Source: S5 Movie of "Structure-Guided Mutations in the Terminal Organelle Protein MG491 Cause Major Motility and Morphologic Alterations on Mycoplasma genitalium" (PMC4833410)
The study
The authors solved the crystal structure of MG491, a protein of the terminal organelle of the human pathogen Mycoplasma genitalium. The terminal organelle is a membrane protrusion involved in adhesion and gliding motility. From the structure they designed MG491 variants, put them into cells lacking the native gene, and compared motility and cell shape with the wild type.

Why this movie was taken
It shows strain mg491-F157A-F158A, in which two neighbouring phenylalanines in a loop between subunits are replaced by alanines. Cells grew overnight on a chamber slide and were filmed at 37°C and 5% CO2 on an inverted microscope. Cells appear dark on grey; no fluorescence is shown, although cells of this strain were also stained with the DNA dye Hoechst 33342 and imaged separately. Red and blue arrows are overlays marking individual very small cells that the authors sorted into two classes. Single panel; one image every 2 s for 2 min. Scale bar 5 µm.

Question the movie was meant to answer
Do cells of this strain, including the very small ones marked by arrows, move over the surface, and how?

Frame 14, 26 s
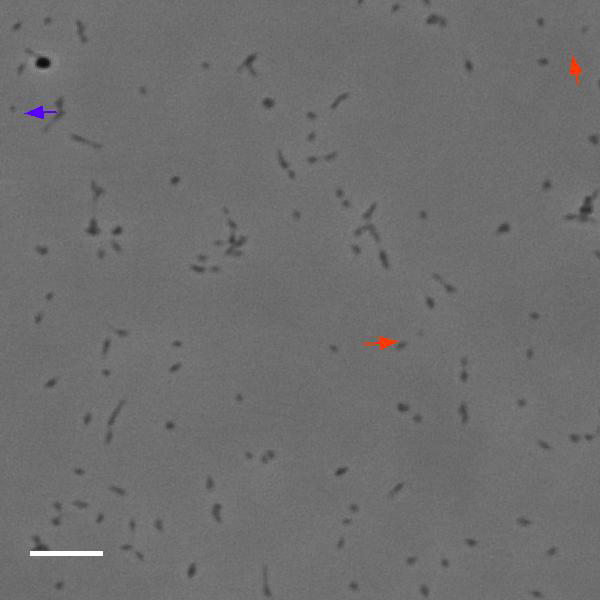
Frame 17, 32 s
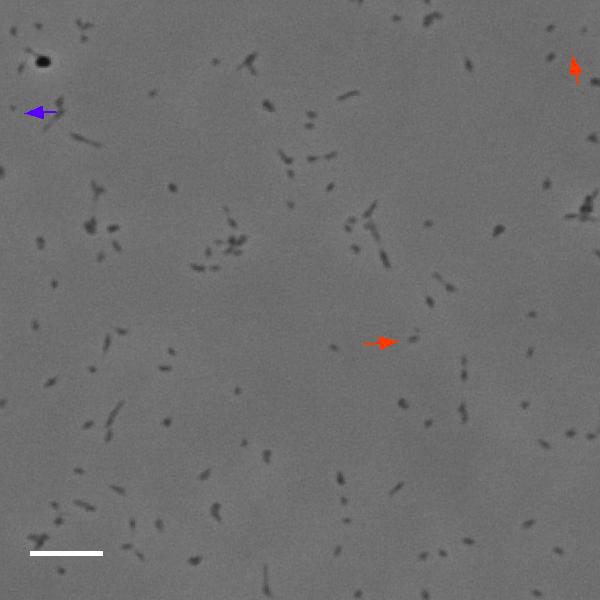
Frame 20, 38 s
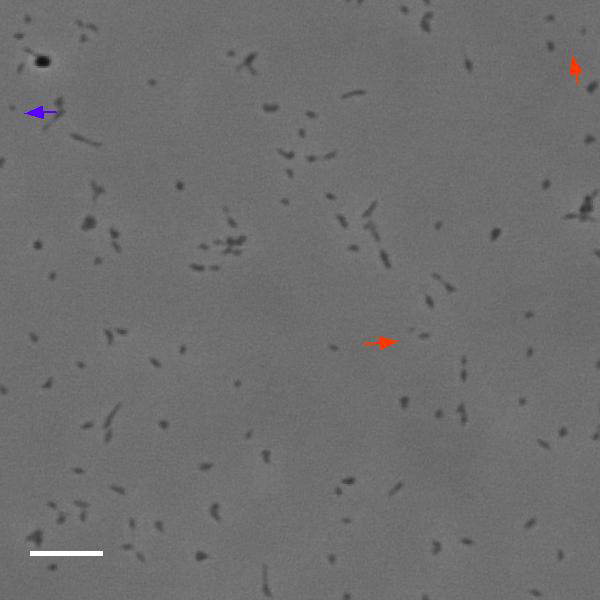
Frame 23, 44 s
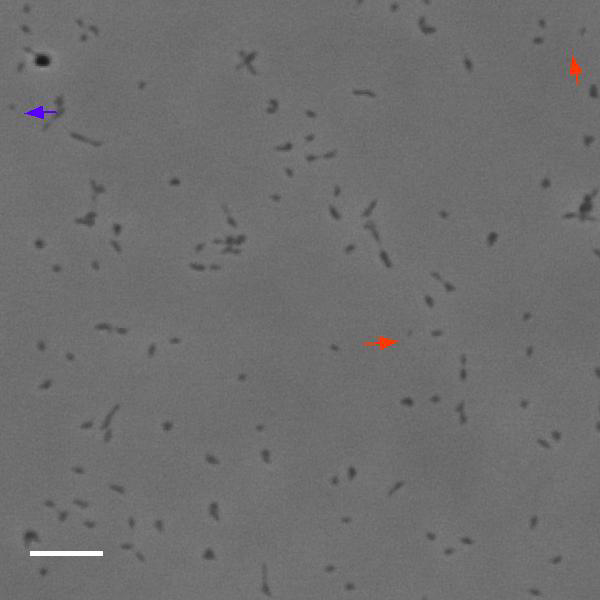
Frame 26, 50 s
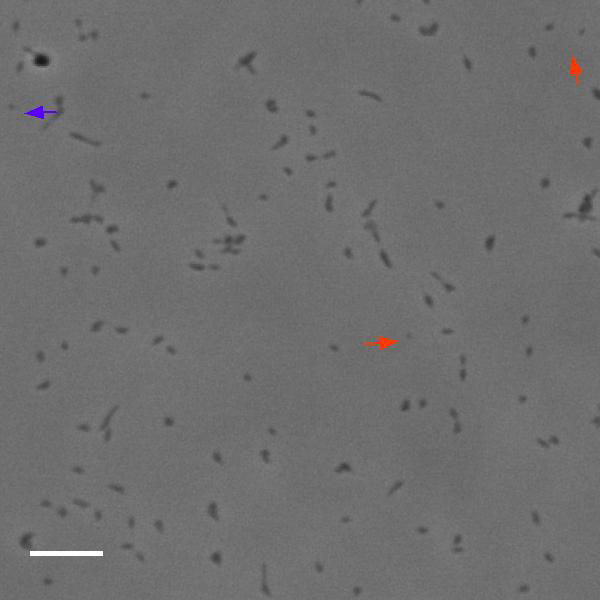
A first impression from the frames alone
A long-lived thin strand holds a small cluster to an anchored cell, then shortens and swings in after the last partner leaves. A thin strand links the Y-shaped body to the compact body, visible by about 20 s and plain at 34-64 s. It still joins the Y to the middle of the unfolded chain at 54-62 s, with about 2 µm between the bodies. The strand-bound cell hardly moves while two neighbours are attached. One neighbour leaves at about 64-72 s and the other between 88 and 92 s. The remaining cell then moves about 1.6 µm over 88-116 s, ending level with the Y at roughly 1 µm, and the gap strand is gone. Inference: the strand may be an elastic or shrinking membrane connection under tension, previously balanced by gliding neighbours. This differs from the brief strand at 106-120 s in the corner. If real, unequal pulling by gliding cells stretches incompletely separated sisters, and removing the load lets them come back together rather than separate.

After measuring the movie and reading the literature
A thin strand ties a cell to another
In one event, a faint strand linked a tiny mycoplasma to a stuck neighbour about 2 µm away (centre to centre), and around the time its last companion left, the cell moved past the neighbour and the gap shortened; whether it was gliding or being pulled could not be decided.

This is one event, and the decisive tests could not be run: gliding direction is not resolved in the cell, nothing marks membrane, and no second release was found.

Mycoplasma genitalium has no wall, glides by its terminal organelle, and is thought to use gliding to help sisters part. The first reader saw a thin strand holding a small cluster to a stuck Y-shaped body, and proposed an elastic tether that drew a cell back once its partners had gone.

The strand is real. An automated scan flagged it in 10 of 16 windows from 2 to 92 s, and it can be followed by eye as the pair pivots, although it is not resolved above background at 14-20 s. It is not special to this mutant: 2 of 5 other movies show clear strands. One wild-type pair stays at 1.75-1.88 µm for two minutes; four ΔloopL2 strands are clear, one stretching and then fading.

The sequence is mostly right. One partner leaves at 68-70 s, the other at 88-90 s. The remaining cell moves 1.62 µm by 116 s, and its distance from the hub falls from 1.93 µm at 78 s to about 1.25 µm after 102 s. But the pair had already pivoted about 40° with partners attached, and movement picked up at 82-88 s. A link to the partner might have broken unseen then, so this onset does not settle cause.

A taut tether should pull along itself. The cell went straight up the field, 49-55° off the strand around release, at right angles by 104-112 s and beyond it later; the upper arm as anchor gives 32-34° rising to 83°. Speed was 0.113 µm/s for one interval, near 0.060 for 20 s, then slower. That is within the speeds in this movie, yet slower than the partner freed earlier and than the paper's mean of 0.100. An exponential fits the whole interval better, but not the first 20 s. Gliding past the neighbour explains the straight path and distance minimum; the fast step and late slowing count against gliding alone, and another cell passing within 1.1 µm at 84-86 s confounds both. I put gliding at about 55% and tension at about 25%.

The source paper uses this movie for gliding and minute cells; I found no mention of such strands in the passages read, though its SEM shows threads joining bodies in other mutants. Elastic strands between wall-less cells are known in Listeria L-forms, and gliding as a force in delivering the new organelle before division is stated for mycoplasmas. What remains is a single live example of a known kind of connection. Membrane dye, faster frames and more release events would decide the cause.

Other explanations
1) Elastic or shrinking tether pulling the cell in (first reader), alone or with gliding: about 25%. FOR: step at 88-90 s, distance 1.73 to 1.27 µm in 14 s, slowing, exponential over the whole interval; shortening holds for three anchor choices. AGAINST: motion off the strand for both anchors tested for direction, one fast interval only, then steady speed for 20 s; distance also fell 2.51 to 1.96 µm at 26-42 s with partners attached, though that is a cluster centroid; the wild-type strand kept its length for 120 s (1 of 1, possibly held at both ends). Guidance by local adhesion could turn a pulled cell off axis, so not excluded.
2) Pushing or steering by contact: about 5%. The partner freed at 68 s passes at 1.08-1.09 µm at 84-86 s as motion starts; another cell reaches the last partner at 88-94 s.
3) The strand is a tail or stretched terminal organelle of one cell, not a bridge between sisters: about 12%. Minute-cell phenotype makes it reasonable; phase contrast cannot separate it.
4) Optical artefact: about 3%. Against: follows the pivoting pair, beats the random-direction null in 10 of 16 windows, similar strands in 2 of 5 other movies.

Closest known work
Nearest: PMC5123018 (passages opened): Listeria L-forms stay transiently linked by elastic, flexible membranous strands with shared cytoplasm. Same: thin strands between wall-less bacterial cells. Differs: no gliding; strand nature proved there, not here.
PMC2759538 (passages opened): M. genitalium; states that the existing terminal organelle's gliding provides the strength to deliver the new one to the opposite pole. Differs: no tether followed.
PMC8475190 (passages opened): M. genitalium mraZ mutant, cytokinetic cells 1.65 µm against 1.12 µm in wild type. Differs: fixed SEM, no shortening.
PMC4923136 (passages opened): review; terminal organelles detach and glide off in P41/MG491 mutants. Differs: detachment, not re-approach.
PMC4833410 (source, opened).
Leads not opened: Hasselbring and Krause 2007 on P41; Lluch-Senar 2010 (from memory) on division without ftsZ.
Left as new: one live record of a strand-linked pair in a gliding mycoplasma pivoting and closing its gap around partner departure.

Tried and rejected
Fast recoil then relaxation along the strand: one 2 s interval only, and off axis. Exponential relaxation as proof of elasticity: indistinguishable from a line at 90-110 s. Other anchors: shortening remains for upper arm and right lobe; direction off axis for the upper arm, not tested for the right lobe. Strand specific to F157A-F158A: rejected, seen in wild type and ΔloopL2. The other long-lived hit in this movie (385,250), an elongated joined pair: no release event. The dark particle tried as a still control gave 0.8-3.4 px steps and was unusable; residual scatter of the focal track was used instead, which is not an independent control. Strand intensity at the end as evidence of loss: contaminated by an arm of the Y. Could not be run: terminal organelle direction, membrane continuity, further release events.

